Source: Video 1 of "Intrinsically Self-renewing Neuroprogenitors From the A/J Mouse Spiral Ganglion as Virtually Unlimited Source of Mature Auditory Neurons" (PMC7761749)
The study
The authors isolate progenitor cells from the spiral ganglion (the auditory nerve ganglion of the cochlea) of newborn A/J-background mouse pups, grow them as floating spheres with growth factors, and test how they propagate and what they become when the growth factors are withdrawn. They call these cultures "phoenix" cells.

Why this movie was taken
To follow phoenix cells at passage 36 under differentiation conditions. In the paper's protocol, spheres are dissociated to isolated cells, seeded on Matrigel-coated plates, and kept in medium without mitogenic growth factors but with LIF, NT3 and BDNF, changed twice a week. One greyscale panel, apparently transmitted light; no fluorescent marker is described. The time lapse is stated to cover 168 h; with 163 frames this suggests about 1 h per frame, but the interval is not stated. No clock or scale bar is visible in the frames supplied.

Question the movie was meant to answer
Do the shape, position and arrangement of the cells change over a week in differentiation conditions, and if so, how and when?

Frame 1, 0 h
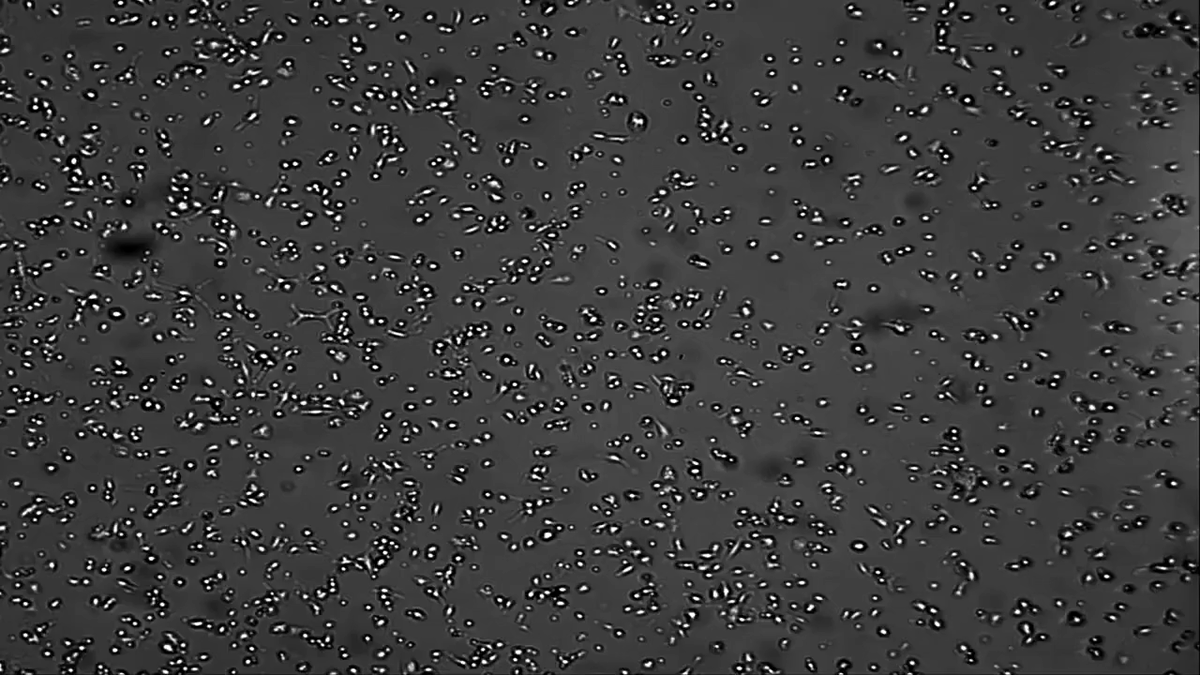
These are progenitor cells derived from the newborn mouse spiral ganglion, the ganglion whose bipolar neurons carry hair-cell signals to the brainstem and whose glia ensheathe them. Mitogens normally keep such cells dividing as floating spheres. Here the spheres have been dissociated and the mitogens withdrawn, which should favour cell-cycle exit. Matrigel supplies laminin and collagen for integrin-based adhesion and process outgrowth. NT3 and BDNF act through TrkC and TrkB, the receptors that support spiral ganglion neurons in vivo. LIF signals through gp130; in other cultures from mouse spiral ganglion spheres it raised the numbers of both neurons and glia while keeping some progenitors cycling (PMC2080640), so division need not stop. The test is whether isolated cells, after 36 passages, can still change shape and organise themselves.

At this point the population is dispersed and mostly unpolarised: many cells are round and strongly refractile, singly, in pairs or in small groups, as expected of cells that have barely spread. Attachment has nevertheless begun, because a minority are spindle-shaped or carry short processes, and one already has a branched, elongated form. The pairs could be recent divisions, incomplete dissociation or chance contact. Some round cells may be dying, and without markers shape alone cannot separate neurons from glia or progenitors.

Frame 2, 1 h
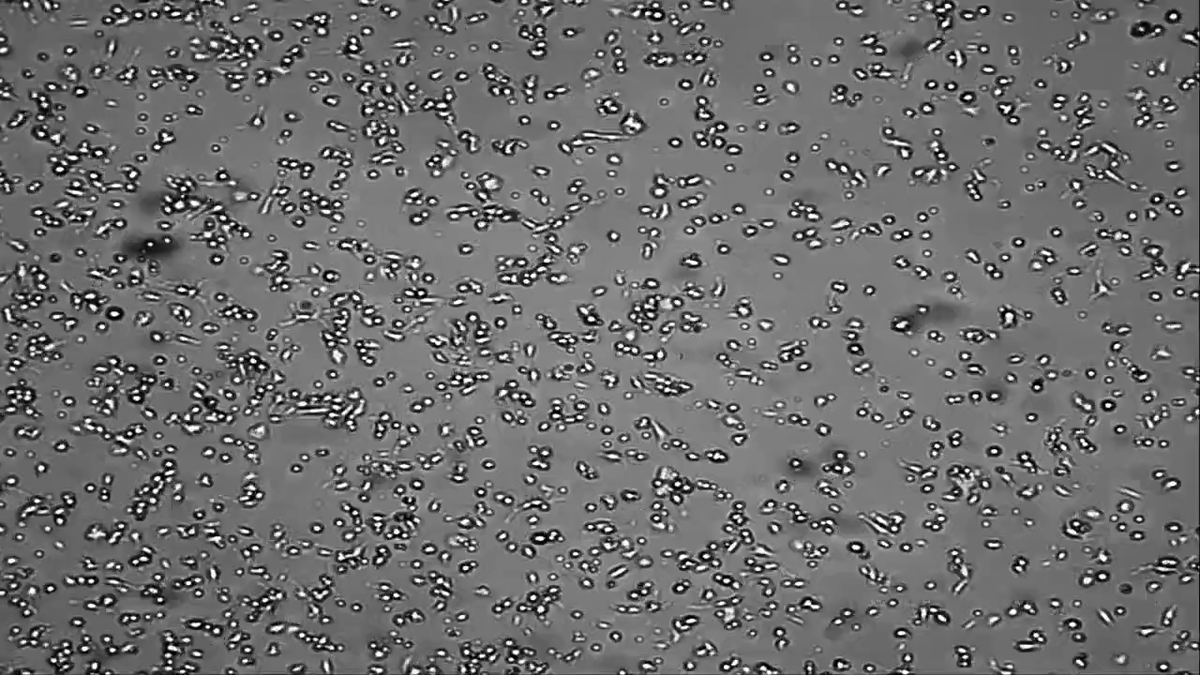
Most cells have not yet committed to a spread shape: they are still round and refractile, and many keep roughly the same places and neighbours, as expected if they are at least loosely held by the Matrigel. The minority that had already polarised are the active ones. Near the edge of the sparser region, a cell that was bent and elongated now appears as a tripod with three tapering arms. Elsewhere, slender cells lie end to end or against round neighbours in short, branching chains.

Shape change within about an hour fits actin-driven protrusion and integrin adhesion, probably too fast to need a new differentiation programme. The chains could come from migrating cells meeting or from processes extending along neighbours, and one interval cannot separate these. Illumination and focus also changed, making thin processes easier to see at that edge, so I would not claim a population-wide rise in process-bearing cells. There is no clear loss or gain of cells.

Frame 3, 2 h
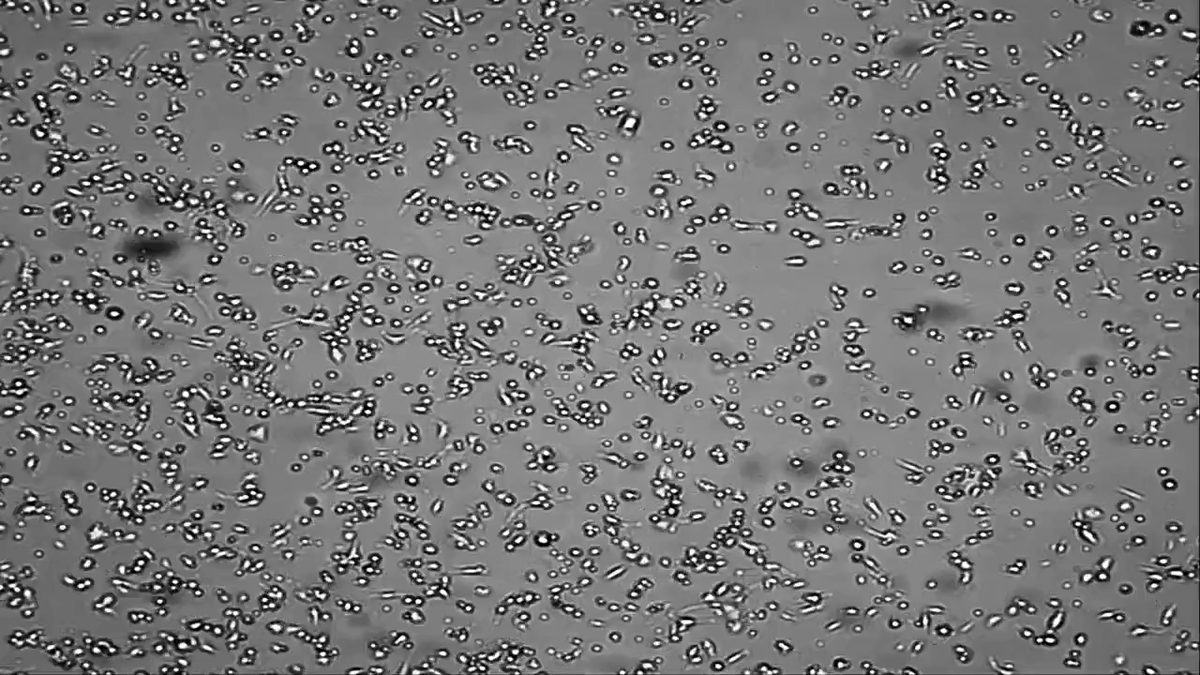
Cells are rearranging faster than they are differentiating. Many have shifted by a cell diameter or more relative to neighbours that stayed put, so the local groupings differ, and the stable landmarks argue against a shift of the whole field. A raft of side-by-side elongated cells near the centre has loosened into a more open, angled group, and slender cells now lie in a gap in the sparser region that was nearly empty. The tripod cell persists but redistributes its arms: the long one shortens while the two at its base lengthen slightly and spread, suggesting that its processes are being remodelled rather than fixed as neurites.

This fits crawling, with actin protrusion and myosin-driven retraction on Matrigel while cell-cell contacts form and break. Some round cells may instead be drifting or being pulled by neighbours, and at this interval many cannot be followed individually. My earlier emphasis on cells holding their places was therefore too strong. Most remain round and refractile, and there is no clear change in cell number or sign of lineage choice.

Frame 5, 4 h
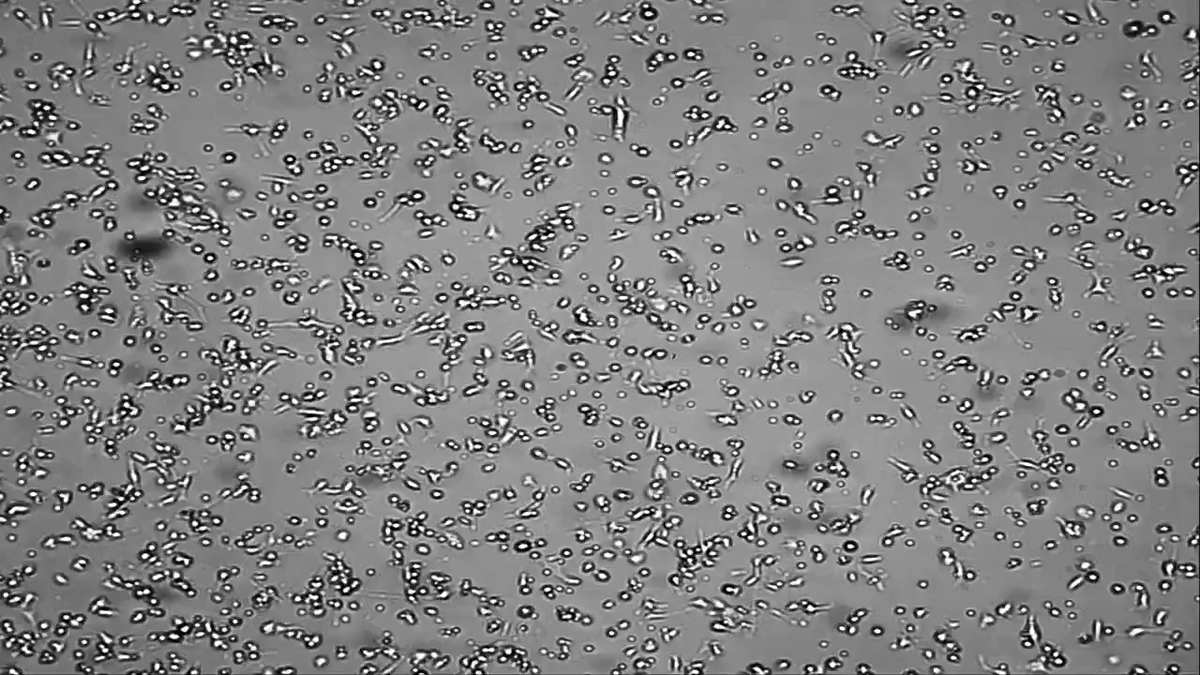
Motility continues to outpace differentiation, but a few more cells appear to be gaining multipolar adhesion. Small cells with several short arms now lie among the round ones. The tripod cell has kept its position for hours: its arms were longest at 3 h and are shorter and blunter at 4 h, around a compact body. A second, triangular cell near it has also held its place since at least 1 h, so this small group of anchored cells is stable rather than newly formed. This suggests anchorage at several integrin contacts, with actin protruding between them.

Contacts between cells remain temporary. Near the centre, elongated cells lined up into an oblique chain by 3 h, and by 4 h these had become a shorter fan beside a small bundle of parallel slender cells. The slender cells that bridged the sparser gap at 2 h have dispersed. Meanwhile a bent cell and a large pale cell nearby barely moved, so the rearrangement probably reflects individual crawling and loose adhesion rather than bulk flow. Most cells are still round, with no clear change in number, and the branched shapes do not identify a lineage.

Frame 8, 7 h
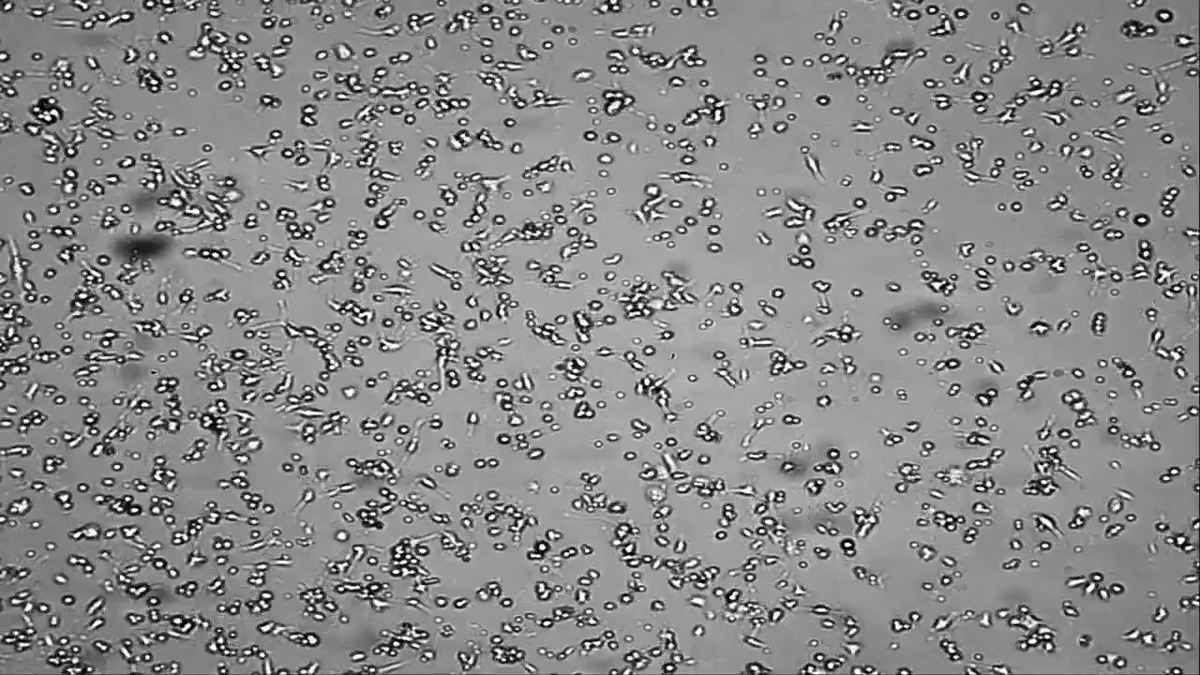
Some contacts now last for hours, so my description of contacts as temporary was too general. Left of centre, the slender cells that formed an oblique chain at 4 h had converged on a branching junction by 5 h, and by 6 h the chain had given way to a compact group. A long, straight extension from this group persists through 7 h. Another small group around a pale, spread cell also stays in place while its outline and surrounding cells change. A few well-anchored cells probably act as sticky hubs, holding neighbours through adhesion molecules such as cadherins, while actomyosin contraction draws slender cells in.

Elsewhere, remodelling continues: by 7 h a long bipolar cell with thin processes lies below the first group, where none was obvious at 6 h. It could have elongated there or crawled in. Loose cells still reshuffle hourly, most remain round, and neither a clear change in number nor field-wide clustering is evident. The long extension could be a neurite, a glia-like process or a stretched trailing cell.

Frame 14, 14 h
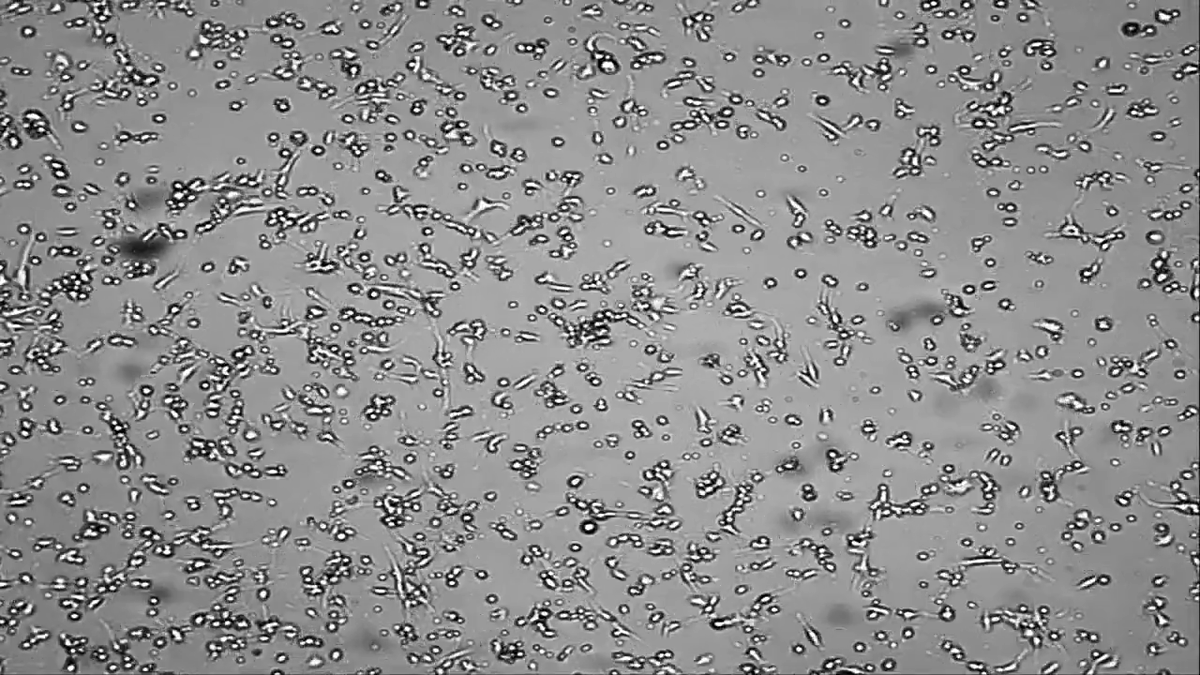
Phoenix cells are moving from isolated rounding towards elongation and linkage: by 14 h more of them are long and slender, and strings of cells with clearer spaces between them are commoner than at 7 h. The shift is gradual, and many cells remain round. Sustained adhesion to Matrigel probably lets actin-driven protrusions be reinforced by microtubules, while cells crawl along or pull on one another.

The branching junction left of centre shows this best. An elongated cell or pair settles obliquely above it by about 10 h and remains. Below it, the earlier straight extension breaks up and changes over several hours, then a longer, thin strand joins the site by 14 h, so the site has proved more stable than the process I called persistent. Above, a pale triangular cell holds its place from 11 h, probably through several adhesions.

Guided migration, process growth and loss of unattached cells could all contribute. These shapes still fit neurons, glia or motile progenitors.

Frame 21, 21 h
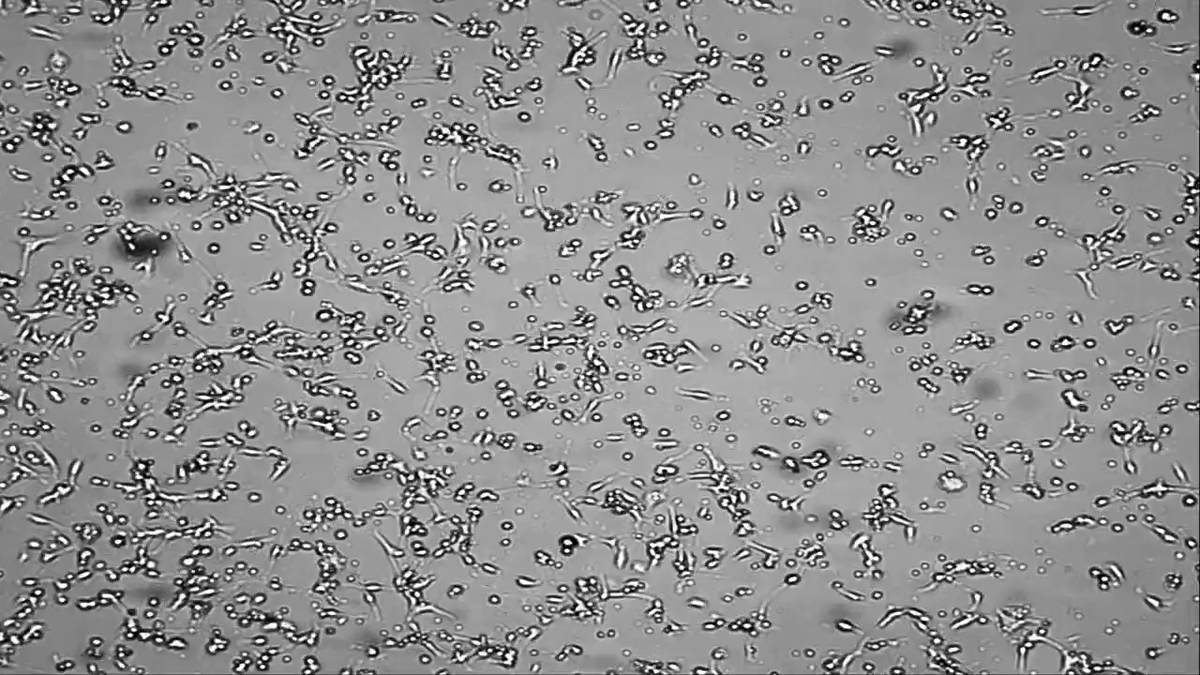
Phoenix cells are increasingly gathering into small clusters joined by slender cells or processes, and by 21 h these assemblies are separated by more open substrate than at 14 h. Cell-cell adhesion and actomyosin pulling probably compete with grip on Matrigel, and not every cluster lasts. The central raft packs tightly at 15-16 h, loosens by 17 h and has become looser strings by 20-21 h.

Left of centre, the strand below the branching junction survives throughout, although its shape changes. A few cells collect partway along it by 16 h and stay as a small node, with a broad, pale process linking them upward at 19-20 h. Anchored cells may be guiding and retaining others. The pale triangular cell narrows to a spindle by 15-16 h and then cannot be followed, so its multipolar shape was temporary.

Many cells remain round. Migration could explain this coarsening without proliferation, and the linking processes still do not identify neurons or glia.

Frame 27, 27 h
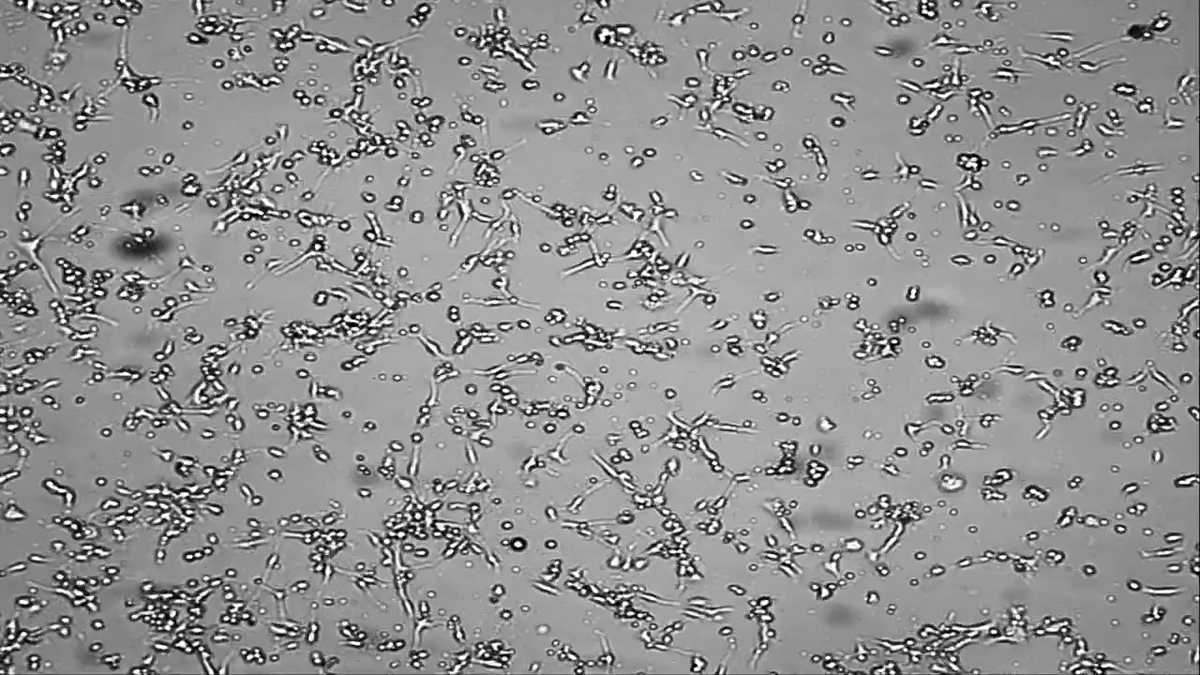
Phoenix cells now reorganise whole clusters as well as joining them: compact clumps are opening into stars and cords of elongated cells. Right of the dense lower-central clump, a tight cluster at 21-23 h loosens by 24 h as spindle cells appear around its rim, and by 27 h it is a cross-shaped group with cells radiating from a small core. A nearby raft also becomes star-shaped, while a central clump held until about 25 h stretches into a side-by-side string by 27 h. Stronger Matrigel traction at the rim probably pulls cells outward while adhesion keeps them joined, though incoming spindle cells could produce the same shape.

One slender link, evident by 23 h, persists to 27 h between an upper branched cell and the dense clump below, which becomes more crowded. It may bear tension or guide cells. Open substrate widens, but round cells remain numerous, so recruitment explains this without clear loss or division. The arms could still be glia-like, neuronal or migratory.

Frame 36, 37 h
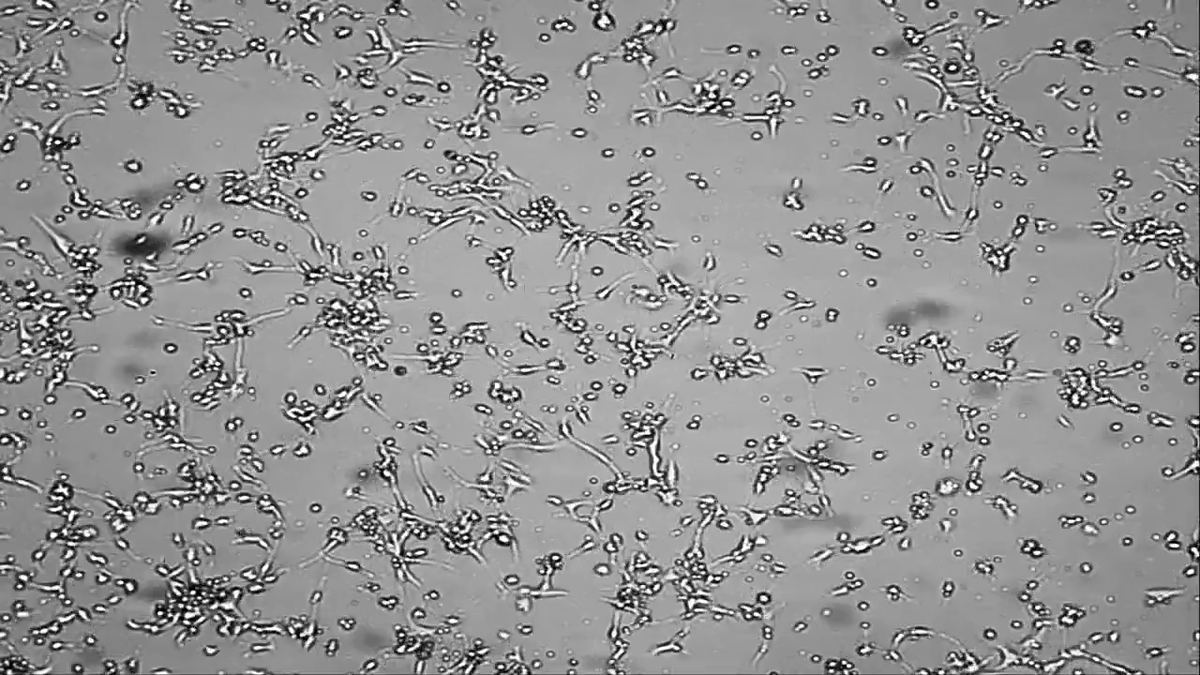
Phoenix cells are moving from separate stars towards a patchy network, in which hubs consolidate while the links between them keep turning over. Left of centre, a horizontal raft gathers into a compact clump by about 30 h and remains a dense hub at 37 h, and the lower-left clump also tightens. This fits cell-cell adhesion and actomyosin contraction locally outweighing grip on Matrigel. The lower-central clump does the opposite, opening into smaller groups joined by spindle cells.

The slender link I thought might bear tension is gone by 29-30 h, so it was not a lasting scaffold. Below the centre, another long extension is evident by 31 h and still meets a cell junction at 37 h. An arched cord has also assembled above the centre by 35 h, and branching chains now cross the sparser upper right. Cells probably follow and reinforce existing contacts, although process growth may contribute. Many round cells remain, and neither division nor lineage can be read here.

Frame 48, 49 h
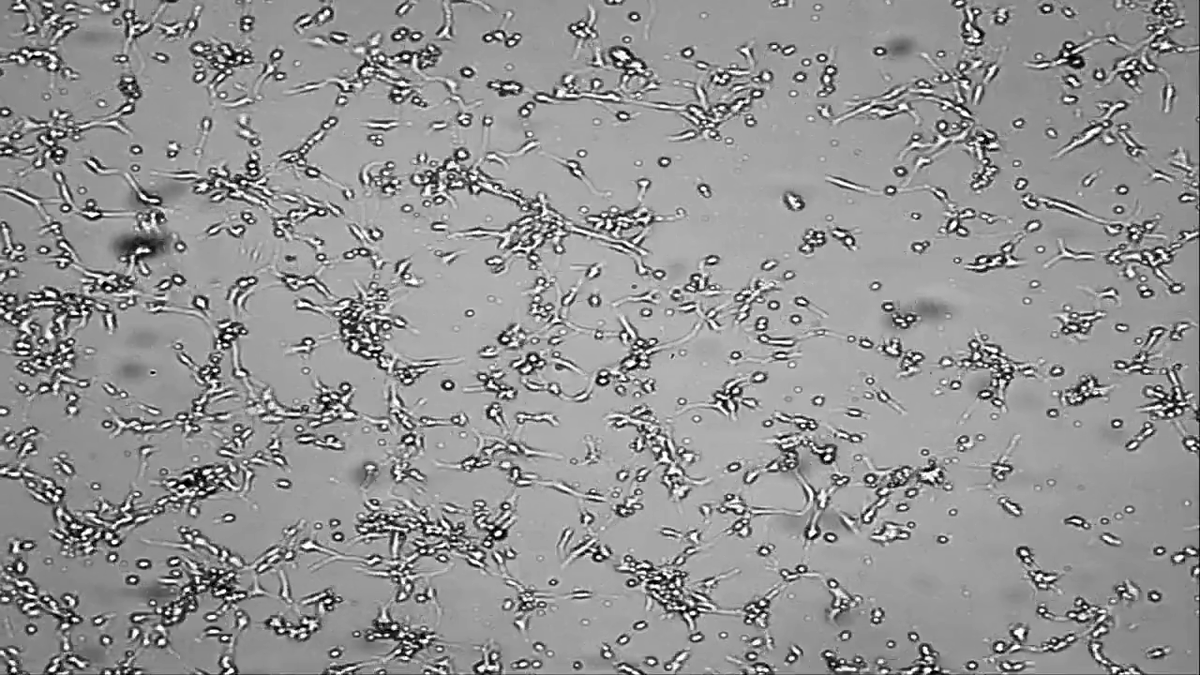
Phoenix cells are now consolidating hubs and cords that outlast the processes linking them. Below the centre, two neighbouring groups draw together from about 39 h, join by 43 h, and persist to 49 h as one dense raft with spindle cells fanning from its side. The arched cord above the centre also survives, gathering into a thicker oblique bundle. Cell-cell adhesion and contractility probably pull groups together, while Matrigel grip keeps the rims spread.

A straight process or stretched cell hangs from that cord from 39 to 45 h. By 47 h cells are strung along its path, and by 49 h mainly a loose string remains. This suggests contact-guided migration, although cells could have assembled there independently. The long extension below the centre shortens and loses its form by 45 h, so it too was temporary. The left-central hub stays in place but becomes more elongated.

Many cells remain round, with no clear change in number. Such plastic links fit migratory or glia-like cells better than stable neurites, but do not prove lineage.

